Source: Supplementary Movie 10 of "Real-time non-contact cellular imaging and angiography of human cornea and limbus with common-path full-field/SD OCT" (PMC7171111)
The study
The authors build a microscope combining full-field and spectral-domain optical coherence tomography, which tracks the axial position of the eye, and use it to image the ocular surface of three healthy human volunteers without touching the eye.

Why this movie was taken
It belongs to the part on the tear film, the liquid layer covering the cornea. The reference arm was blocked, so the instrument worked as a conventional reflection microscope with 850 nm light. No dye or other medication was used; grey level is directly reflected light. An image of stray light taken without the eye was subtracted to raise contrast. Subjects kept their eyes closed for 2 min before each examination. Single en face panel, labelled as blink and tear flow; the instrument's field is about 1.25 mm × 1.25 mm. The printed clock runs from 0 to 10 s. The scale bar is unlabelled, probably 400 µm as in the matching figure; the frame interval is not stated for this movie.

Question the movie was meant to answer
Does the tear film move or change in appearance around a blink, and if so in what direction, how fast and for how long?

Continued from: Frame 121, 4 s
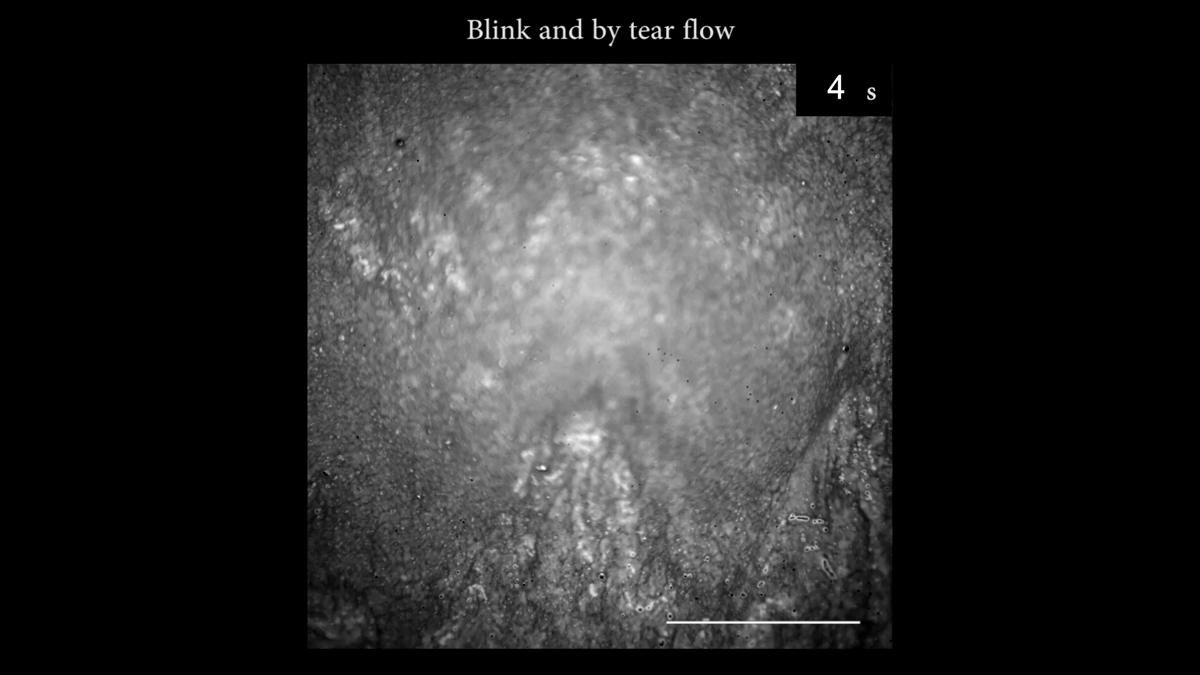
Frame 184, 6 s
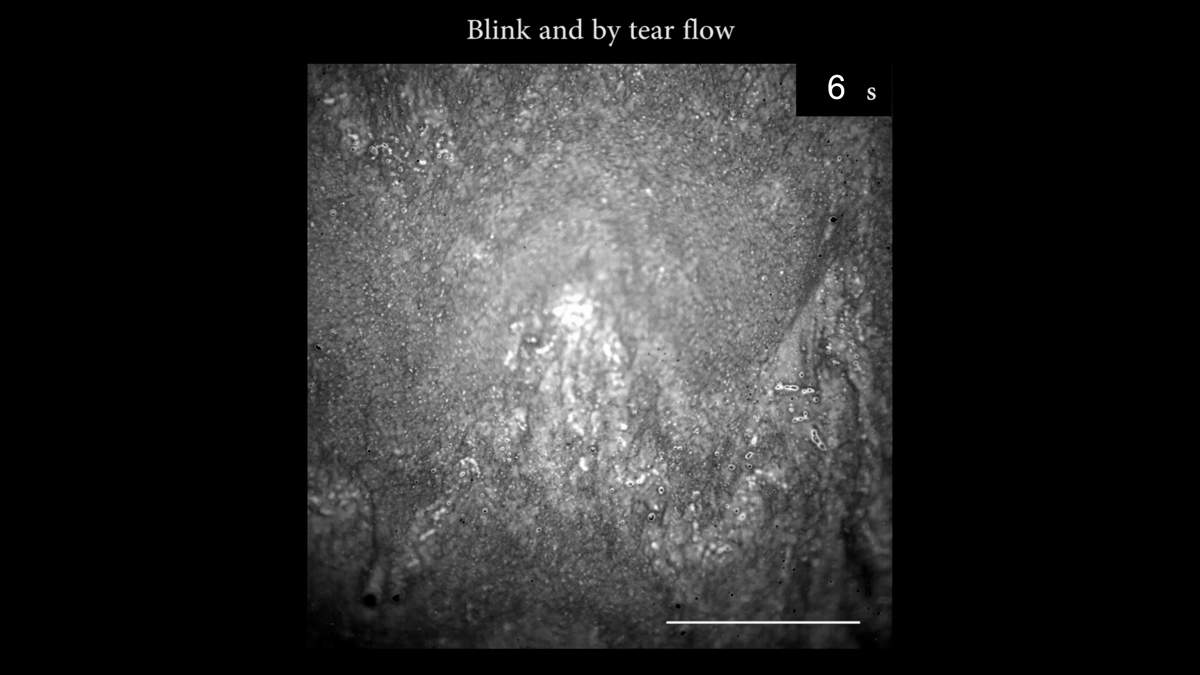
The post-blink tear film is still creeping upward at 6 s, about 5 s after the blink, so relaxation has a long, slow tail. The bright clump, the rod-shaped droplets, the dark body by the oblique seam and the droplet chain on the opposite side rise together by about 265 µm, or roughly 0.12 mm/s, with no clear slowing between the first and second half. The residual surface-tension gradient is probably small, and a slow, steady eye drift could contribute. A late sideways jump of about 40 µm, with a slight downward reversal, is probably eye movement.

Spacing holds to within about 10 µm, and the strands and seam survive, so the lipid sheet neither shears nor mixes visibly. No dark spot opens and widens, so there is no sign of film break-up.

Tracked travel since the blink now totals roughly 2.6 mm, equivalent to about 10° of eye rotation, which strengthens the case for flow. Two dark bodies, one with a vertical streak, ride in from below; they resemble the pre-blink pair, but their identity is unproven.

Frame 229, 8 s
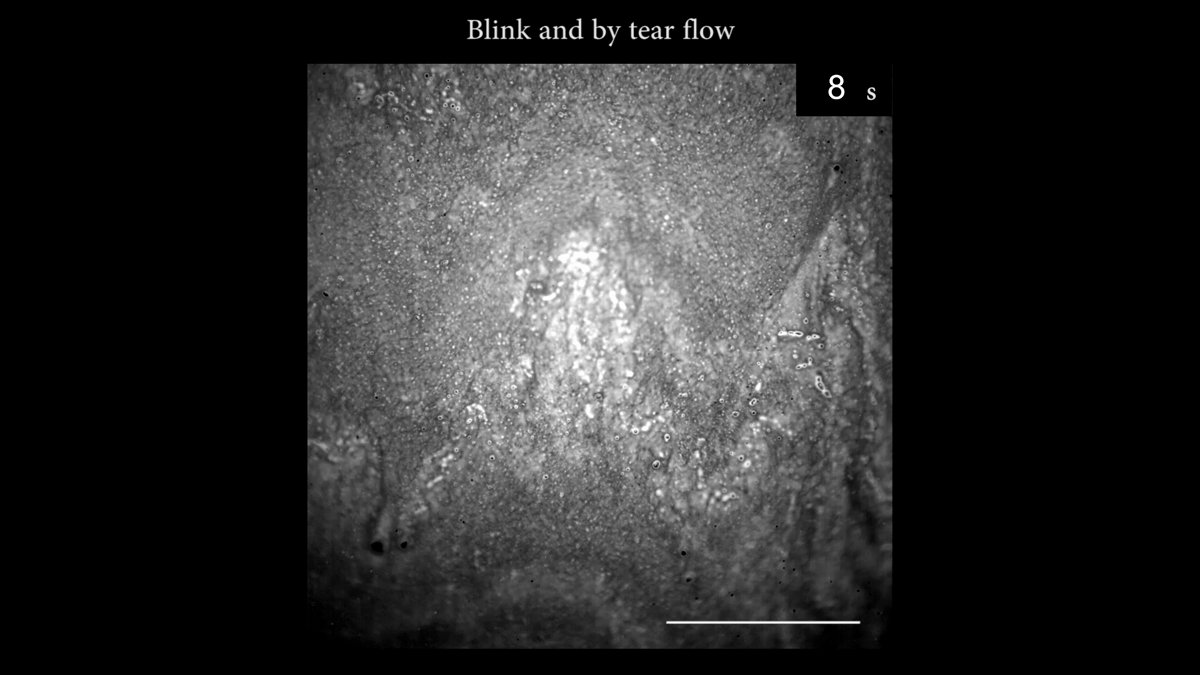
The post-blink tear film is still creeping upward at 8 s, but its relaxation is nearly spent. The strand-trailing clump, rod-shaped droplets, dark body by the seam and lower dark pair all rise together by about 105–115 µm in roughly 1.5 s. That is about 0.07 mm/s, against about 0.12 mm/s in the previous interval and about 4 mm/s just after the blink. The fall is too drawn out for one exponential: a fast phase in the first second is followed by a slow one lasting several seconds. King-Smith and colleagues likewise found a rapid upward movement followed by a slower steady one (reviewed in PMC13315710).

The remaining speed is close to that of slow fixational eye drift, so this tail is weaker evidence for flow than the earlier surge. Another late sideways jump of about 40 µm, with a slight downward reversal, is probably eye movement.

Strands, seam and droplets keep their arrangement to within about 10 µm, and no dry spot opens. The lipid layer therefore still behaves as a coherent sheet over a film that remains stable about 7 s after the blink.

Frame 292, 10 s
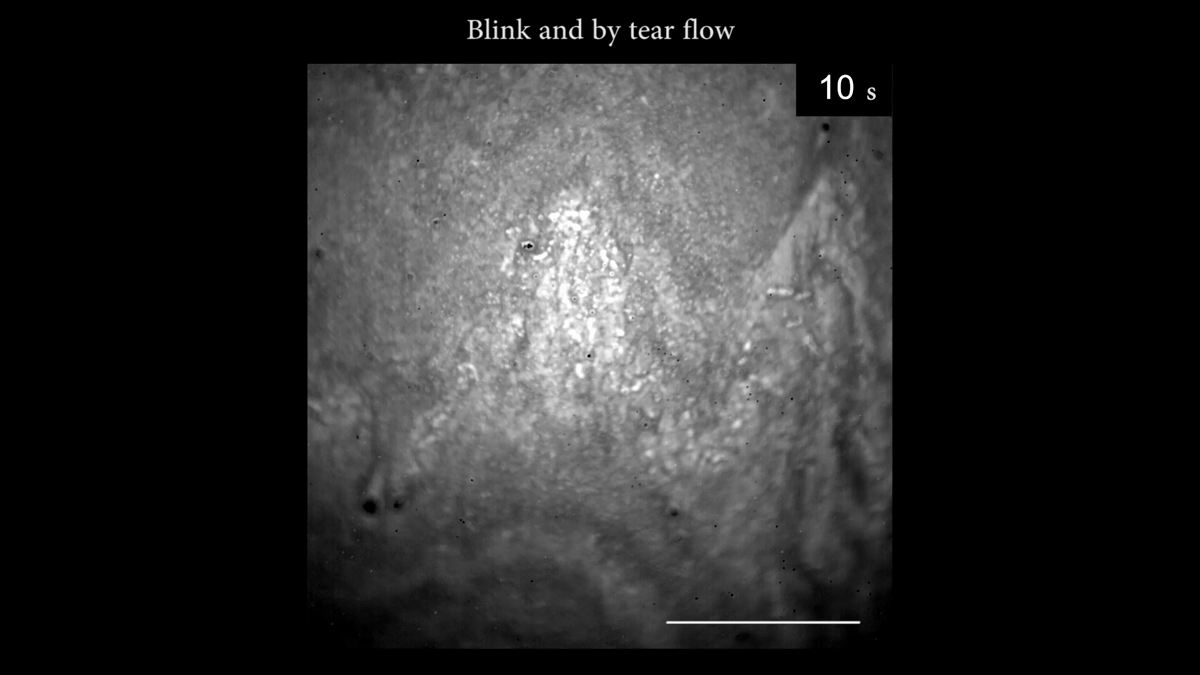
The post-blink tear film is still inching upward at 10 s, about 9 s after the blink, but this tail may now be mostly eye drift. The bright clump, rod-shaped droplets, dark body by the seam and lower dark pair all rise by about 80–90 µm, or roughly 40 µm/s, compared with about 4 mm/s just after the blink. The rise is uneven, with pauses and small reversals, so a nearly spent flow is probably combined with slow eye drift. Another late sideways jump of about 45 µm, with a slight downward shift, is probably eye movement.

The clump, strands and seam keep their spacing to within about 10 µm, so the lipid sheet remains unsheared. Peripheral droplets blur, return and blur again while a dark-cored particle beside the clump sharpens, which indicates changing focus rather than dissolving droplets. No dry spot is visible, although peripheral blur could hide a small one.

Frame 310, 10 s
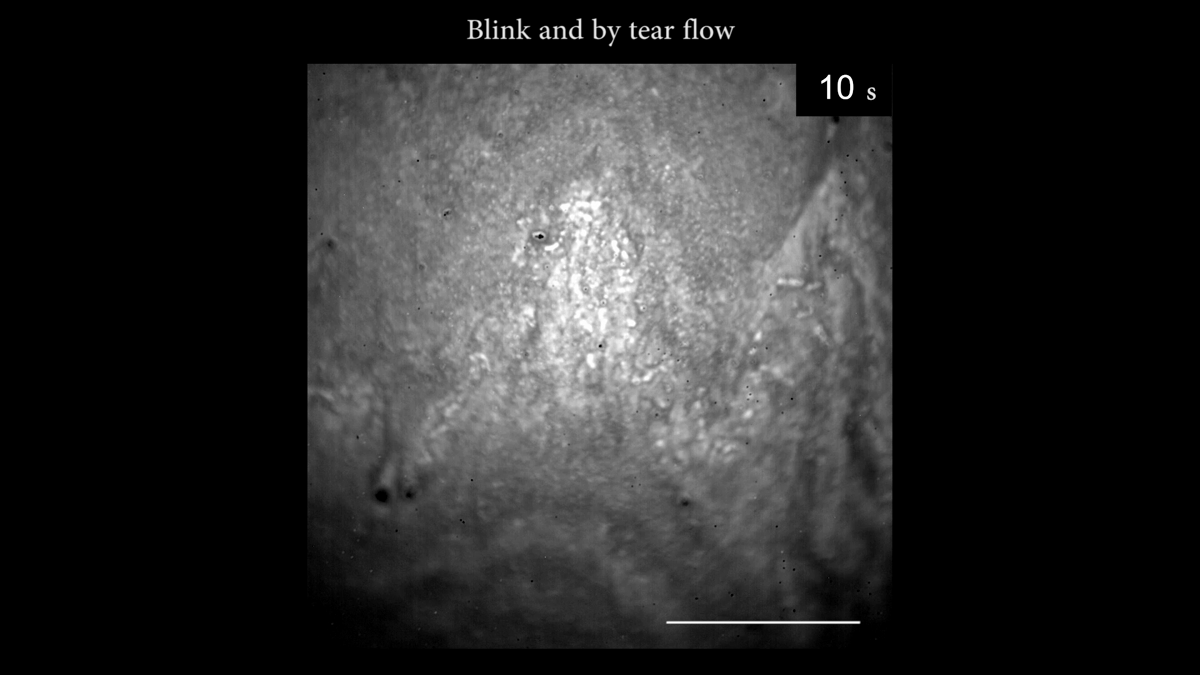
The tear film has essentially finished relaxing, and eye movement now accounts for most of what it does. The dark-cored particle beside the clump, the rod-shaped droplets and the lower dark pair all end about 20 µm higher and 20–25 µm to one side. The path is not a steady creep, however: the film jumps back about 30 µm sideways and returns, and it climbs about 35 µm before dropping by nearly half that. A draining surface-tension gradient should not reverse, so any remaining flow is too slow to separate from fixational eye motion.

The droplets dissolve into haze across the field, then return in the same places, so the eye probably moved axially and the lipid pattern itself survived. No dry spot is visible about 9 s after the blink.

Overall, the movie supports a fast upward surge exceeding 1 mm/s that fades over several seconds, with the tail beyond about 8 s uncertain.

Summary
The tear film is a thin watery layer under a lipid coat that each blink compresses and spreads again. Before the blink (0 s), droplets and dark particles shift together by only tens of micrometres; the sideways jumps are probably eye movement, while a steady upward creep of about 80 µm in half a second may include flow. Just before 1 s the reflection disappears for 0.1–0.3 s, probably as the lid crosses. The film then surges upward at about 4 mm/s, slows to about 1.2 mm/s within half a second, to a few tenths of a millimetre per second between 2 and 3 s, to about 0.12 mm/s at 4–6 s and to about 0.07 mm/s by 8 s. This is probably lipid spreading down a fading surface-tension gradient, dragging water with it. Total tracked travel is about 2.9 mm. The lipid moves almost as a sheet, and no dry spot is seen.

By 6–10 s much of the pre-blink particle arrangement appears to be back, close to its starting position. The blink probably displaced and deformed this film without destroying it, and the upward flow carried it back.

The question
Yes: the film moves and changes appearance around the blink. It flows upward on screen, anatomically upward if the image is upright. The slowing has a fast part (a few tenths of a second) and a slow part (roughly 2.5 s); one exponential does not describe it. About half the travel is over 1 s after the film reappears and about 90% by 6 s. Movement is clear to about 6 s and plausible to 8 s; beyond that, eye drift explains it equally well. In the kymograph, the dark band just before 1 s marks the signal loss; rising trails are steep at frames 65–90, shallower at 140–185 and gentler, though still rising, after 248. An apparent leap and fall near 3 s is a torn, misordered image, not backflow, and about 0.2 s of recording is probably missing there.

The movie answers direction and slowing clearly, but the speed in the first 0.1 s after reopening, the exact duration and the blink itself only partly. It has no epithelial landmark, one blink and no resolved lid edge.

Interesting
1. The lipid layer may keep a memory across the blink. The dark pair with its streak, central dark-cored particle, lower pair, right-hand particle and droplet chain occupy matching relative positions at 0 and 6–10 s, once a simple shear is allowed. In the companion half-blink movie (Supplementary Movie 11), the film is also deformed and largely recovers its pattern. Fairly confident; tracking breaks at the blink. Test: correlate patterns over many blinks.

2. The returned pattern is sheared: right-hand features sit about 300–350 µm higher relative to the left pair, with central ones about 170 µm higher. Rotation fits poorly, because sideways spacing barely changes. Uneven lid-driven spreading could cause this. Moderately confident, if the identities hold. Test: image the lid margin and wider film simultaneously.

3. An oblique dark seam, not evident at 0 s, borders the coarse region with rod-shaped droplets from 3–4 s and persists to 10 s. It could be a fold or a lipid thickness boundary made by the blink. Low confidence. Test: interferometric thickness mapping, and whether break-up later starts there.

